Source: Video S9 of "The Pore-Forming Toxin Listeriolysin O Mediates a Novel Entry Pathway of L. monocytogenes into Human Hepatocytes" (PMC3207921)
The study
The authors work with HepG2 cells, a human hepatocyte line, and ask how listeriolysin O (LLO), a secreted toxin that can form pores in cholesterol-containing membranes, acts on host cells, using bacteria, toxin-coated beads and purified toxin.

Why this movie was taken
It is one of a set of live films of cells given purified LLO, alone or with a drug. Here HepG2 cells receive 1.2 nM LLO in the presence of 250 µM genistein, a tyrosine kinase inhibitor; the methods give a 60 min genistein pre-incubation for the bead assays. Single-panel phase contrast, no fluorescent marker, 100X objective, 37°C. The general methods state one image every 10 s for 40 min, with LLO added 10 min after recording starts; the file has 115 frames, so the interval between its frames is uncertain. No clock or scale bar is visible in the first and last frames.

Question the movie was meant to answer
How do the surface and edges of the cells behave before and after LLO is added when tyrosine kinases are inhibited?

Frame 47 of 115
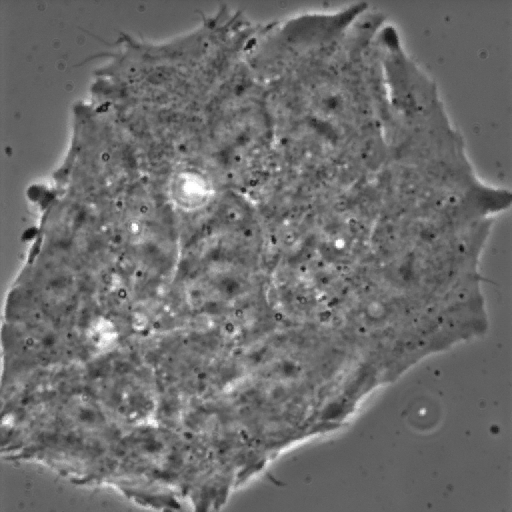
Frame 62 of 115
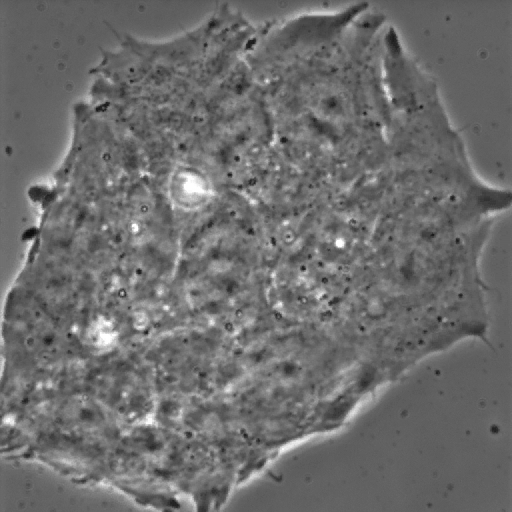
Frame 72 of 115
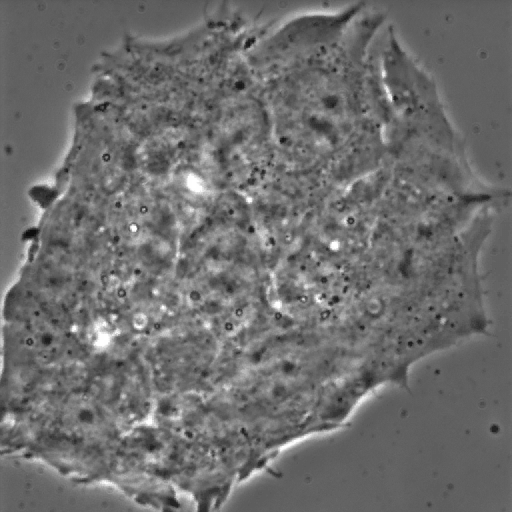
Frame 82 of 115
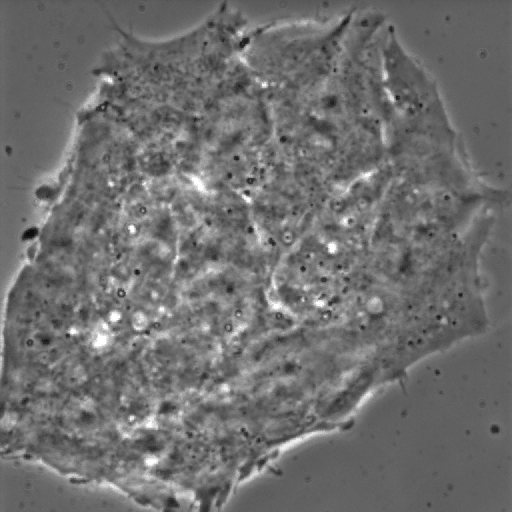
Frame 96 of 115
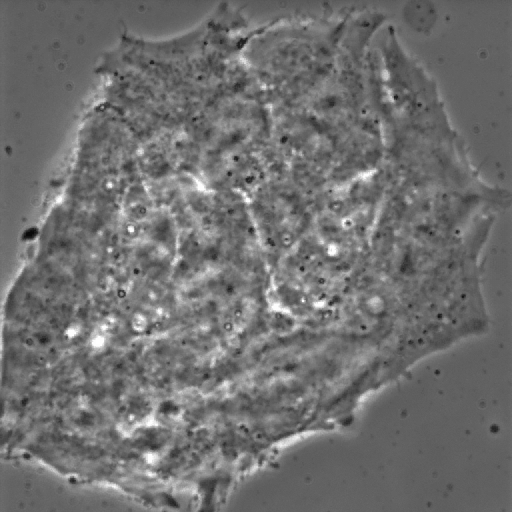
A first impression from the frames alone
Distant parts of the island change together in one short window. Seen: between about 69 and 82 the right process narrows, the ringed compartment collapses, a bright body at the far lower-left corner (prominent from about 31 to 69) fades by 75, the upper dense border is lost, and the left cluster resolves into separate bodies. Inference: such timing across several probable cells suggests an island-wide trigger, such as a calcium wave through gap junctions or a global tension rise, instead of independent local damage. A focus shift at 68 may exaggerate the interior part but cannot readily explain the edge changes.

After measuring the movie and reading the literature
Cell edges give way in turn, not together
In one film of drug-treated liver cells, edges on four sides of the island gave way one after another over about 20 frames following addition of a bacterial toxin, which does not support one simultaneous event and may be slow toxin damage, although the cause was not tested.

Three tests that would settle the cause cannot be done here: no dye shows whether membranes leaked, calcium was not imaged, and no movie shows genistein without toxin. What follows is one island in one film.

Listeriolysin O makes pores in liver cells, and untreated cells answer with ruffles. The authors report none with genistein. Toxin was probably added at frame 31/32, where the field jumps, about 20 s per frame.

The island stays quiet until about frame 60, then changes. In an unselected scan of 55 edge sectors, 10 show a strong step: right at 69, top at 74-75, left at 79 with one at 88, bottom at 89-90. One right sector, on the image border, had a nearly equal step before toxin. The ringed body starts fading at 61. Seven of ten strong steps fall in the first reader's window, so there is a busy period, but the edges go in turn. Tile half-times cluster (quartiles 71-76) without a planar gradient. One simultaneous trigger is not supported; a signal with local delays is untested.

Focus misled part of the list. The lower-left body and left cluster fall on the focus step at 73. The bright central line jumps at 68/69 by the amount it jumped at earlier refocusing. Of weaker edge steps, 14 of 34 sit within a frame of a focus step, and 15 of 55 sectors pass that weak threshold even in quiet frames.

Slow toxin damage is my best guess. After frame 60, 75 of 137 interior tiles turn paler and 20 darker. Calcium-free LLO cells, which the authors call swelling and lysing, do likewise (69 of 96); four other films do not in that window. Measurements against it matter. LLO alone (S7) pales almost as widely when counted from before toxin, only earlier. Inner edge bands darken in 35 of 55 sectors, and edges shift inward, so retraction is a serious rival. No giant bleb forms.

Figures 5, 9 and S6 do not show genistein with soluble toxin. The nearest paper opened, PMC12959841, found more dye uptake after LLO when Src was inhibited in HeLa. More damage under tyrosine kinase block is therefore known. What remains new is one uncontrolled phase-contrast example in HepG2 with genistein, worth a dye experiment but not a conclusion.

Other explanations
1. Edge retraction with thin veils left behind: about 30%. For: inward kymograph steps; inner bands darken in 35 of 55 sectors. Against: 75 of 137 interior tiles brighten, where contraction should darken. May coexist with swelling.
2. One simultaneous island-wide trigger (calcium wave, global tension): about 7%. For: tile half-times have quartiles 71-76, tighter than the late null (91.75-100); 7 of 10 strong edge steps fall in 69-82. Against: the ten span frames 69-90 in groups; the ringed body starts at 61; no planar gradient. A signal with different local delays is untested.
3. Focus alone: about 5%, but it is a major contributor at 2 of the 4 places the first reader named (lower-left body, left cluster combined with real change elsewhere), at the central line, and possibly in 14 of 34 weak edge steps. Against as the whole cause: 7 of 10 strong steps are not within one frame of 68 or 73.
4. Genistein or vehicle effect without LLO: about 12%, not testable here; the cells were quiet until about 60.
5. Late ruffling: about 5%. The pale fringe is not the mobile dark flap seen in S7.
Shares overlap, as 1 and 4 could each accompany the best reading.

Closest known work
PMC12959841 (opened) is nearest: Src inhibition by dasatinib, or Src knock-down, raises PI uptake after LLO in HeLa; dasatinib also raises Draq7 uptake. Same: a tyrosine kinase block with more LLO damage. Differs: cell type, drug, dye readout. Left as new: a single phase-contrast record of late, edge-by-edge change in HepG2 with genistein.
PMC3207921 (source, opened): swelling and lysis in calcium-free LLO; no ruffling with genistein. Late change not described.
PMC6420883 (opened, passages): review of blebbing and actomyosin remodelling after pore-forming toxins; general mechanism.
PMC6215411 and PMC5769656 (abstracts in search only; not opened): endocytosis in LLO repair; signals to neighbours after membrane disruption. The gap-junction search gave no direct LLO match.

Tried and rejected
Debris contrast as focus gauge: too noisy. First boxes for the ringed body and left cluster: misplaced, redone. Textured area: insensitive. Planar wave: R2 0.02. Tile half-time null: window 83-115 gives 64 tiles with a central cluster (91.75-100), so the method favours mid-window times; 4-31 gives 10 tiles. Synchrony across movies: peak brightening fraction 0.37 in S9 at frame 72, about as high in S7 soon after LLO, 0.55 in S5, but S5 reached 0.41 before LLO. 2x edge threshold: rejected because 15 of 55 pass in quiet frames. My earlier statement that LLO alone brightens about a third as much is withdrawn: it holds for the end ratio (+0.02 against +0.06), not for tile counts from before LLO. "Cell by cell" is withdrawn, since cells were not segmented.

